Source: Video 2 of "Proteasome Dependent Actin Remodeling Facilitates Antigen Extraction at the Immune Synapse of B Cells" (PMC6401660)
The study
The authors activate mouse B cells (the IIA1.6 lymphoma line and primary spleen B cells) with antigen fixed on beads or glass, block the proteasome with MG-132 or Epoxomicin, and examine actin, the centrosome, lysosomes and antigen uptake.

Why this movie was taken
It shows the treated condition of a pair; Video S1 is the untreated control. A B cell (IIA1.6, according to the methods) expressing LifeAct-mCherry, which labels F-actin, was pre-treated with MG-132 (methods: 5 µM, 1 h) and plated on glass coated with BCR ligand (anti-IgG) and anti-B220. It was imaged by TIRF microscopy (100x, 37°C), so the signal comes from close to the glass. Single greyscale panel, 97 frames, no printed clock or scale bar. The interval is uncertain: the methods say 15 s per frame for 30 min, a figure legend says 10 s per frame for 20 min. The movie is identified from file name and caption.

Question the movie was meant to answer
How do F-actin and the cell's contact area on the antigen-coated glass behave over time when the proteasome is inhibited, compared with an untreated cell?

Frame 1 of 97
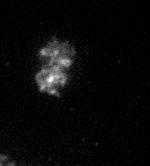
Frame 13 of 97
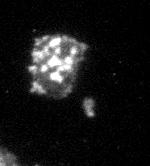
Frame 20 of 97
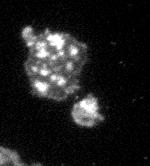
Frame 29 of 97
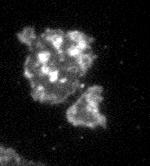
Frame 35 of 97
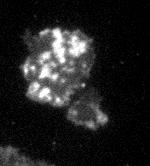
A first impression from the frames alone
The actin site present at first contact seems to be reused for the whole movie. Seen: the focus in the lower lobe at frames 1-6 lies at nearly the same place on the glass as the compact foci of frames 9-17, the chain end of frames 25-29, the isolated focus of frames 39-44, the central pair of frames 50-66 and 75-91, and the upper part of the hooked cluster at frame 97. The signal dims (about frame 22) or spreads into a bar (frames 69-70), then returns within about one or two focus widths, while the contact grows several-fold around it. Earlier notes followed cores over short spans but did not link them to the landing site. Inference: something there outlasts individual actin structures, such as an early BCR-antigen cluster, an adhesion, a ligand-dense patch on the glass, or an organelle docked above. Foci are dense in this region, so chance overlap must be excluded.

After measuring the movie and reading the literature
One landing actin spot stays fixed on glass
In one of two proteasome-inhibited B cells in this movie, one of ten early actin spots stayed within about half a micrometre of where the cell first touched antigen-coated glass for the whole movie (about 24 minutes at 15 s per frame), fading partly once and brightening again.

The tests that could make this general either came out against it or cannot be run. The movie's second cell does not keep its landing site: occupancy 0.27 against a footprint mean of 0.22, with a detector that scores the main site 1.00. Nine of ten early foci in the main cell do not persist to the same standard. The cause needs BCR, ligand or centrosome images, which do not exist. What remains is one focus in one cell.

That focus is well measured. At first contact the main cell's lower lobe holds one bright actin spot. The first reader linked it to later spots in raw frames, but the field drifts about 11 px, more than a focus width. After registration on background dots the link strengthens: a focus lies within 5 px of the landing site in 98% of frames 10-97, against 35% for interior sites and 78% unregistered. With tighter radii the pre-chosen site ranks lower, because the focus shifts about 3 px early. At its settled position, chosen after looking, it is present in every frame from 25 to 97. Giving all sites the same freedom to settle, 3-5% do as well, under three drift estimates. So chance is unlikely, not excluded.

'Reuse' is too strong. The focus splits, both lobes dim around frames 21-23, and the left one recovers; peak signal never falls below 1.7 times background. Persistence with turnover fits best. Two late identifications were wrong: the left of the central pair and the upper hook at frame 97 are another focus.

The pattern as a whole is partly tied to the glass: correlation over 60 frames is 0.27 registered and 0.08 raw, though the gain shrinks by lag 85. Debris is unlikely, since a debris dot is smaller and steadier. Fixed ligand or adhesion is the likeliest anchor, by inference; a docked organelle is not ruled out.

Any effect of MG-132 is undecided. In the one control movie early foci stay enriched to frame 60, then marginally, but it has finer foci, blur and no dots to register on.

The paper describes spreading speed. Its Fig. 3F kymograph of this cell shows long vertical streaks, apparently from a line about 15 px from this focus. The nearest work opened, PMC8236648, already reports B-cell foci that form in the first minute and last up to 20 minutes. What is new is only the registered landing-site measurement in one treated lymphoma cell.

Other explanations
1. Chance succession of foci in a dense field: about 10%. For: with equal freedom 3-5% of sites do as well, only 1 of 10 early foci, second cell negative. Against: continuous signal in the frame-by-frame view and kymographs, and 100% strict occupancy.
2. Drift producing the coincidence: excluded; the result holds under three drift estimates.
3. Debris on the glass: about 3%. A debris dot is smaller and steadier (area mostly 6-10 px, ratio mostly 1.7-1.8); the focus splits and dims.
4. Loss and re-nucleation at a marked spot ('reuse'): about 15%. For: the dip at frame 22 and the lobe switch. Against: never absent at this sampling. Fast re-nucleation and turnover within one focus cannot be separated.
5. Centrosome or organelle docked above: about 15%. For: a single such site in the cell fits a single organelle, and the paper reports actin retained at the centrosome under MG-132. Against: it is fixed to the glass from the first frames, and TIRF samples near the glass. Needs a tubulin channel.
6. Pre-existing ligand-dense patch: about 15%, a variant of the best explanation; no ligand image.
7. Proteasome inhibition lengthens focus life: cannot tell; one treated movie, one unmatched control.

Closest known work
Nearest: PMC8236648 (passages opened). Lifeact-GFP TIRF of germinal-centre B cells; foci form in the first minute, centralise, detected up to 20 min, WASp-dependent. Same: early, long-lived foci in kymographs. Differs: primary cells, fluid bilayers, foci centralise, no inhibitor. Left as new: a drift-registered landing-site test, fixed ligand, MG-132, in one cell.
PMC6917489 (passages opened): Arp2/3-made, highly dynamic foci; Src or Syk inhibition lengthens lifetime and lowers mobility. Soft membrane sheets.
PMC10715734 (passages opened): N-WASP foci move inward from the edge.
PMC8155528 (passages opened): same group and cell line; proteasome structures anticorrelate with synaptic F-actin, dependent on proteasome activity; no focus persistence in the passages read.
PMC4355629 (search abstract only): WASP foci in T cells.
PMC6401660: source paper, Fig. 3F.

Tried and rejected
Came out against: second cell's landing site; 9 of 10 early foci; 3-4 px percentiles at the pre-chosen site; control only marginal after frame 60. Raw-coordinate matching invalidated by drift. First circle misplaced about 10 px low, discarded. Masked cross-correlation gave unstable optima in two blocks, so dot tracks were used. The greedy tracker followed the right lobe and lost it after about frame 32; the frame-by-frame view shows the left lobe survives. The loose 4 px persistence list in a check is weak: 21% of pixels pass. Could not be run: co-imaging of BCR, ligand or centrosome; a matched control with fixed dots.

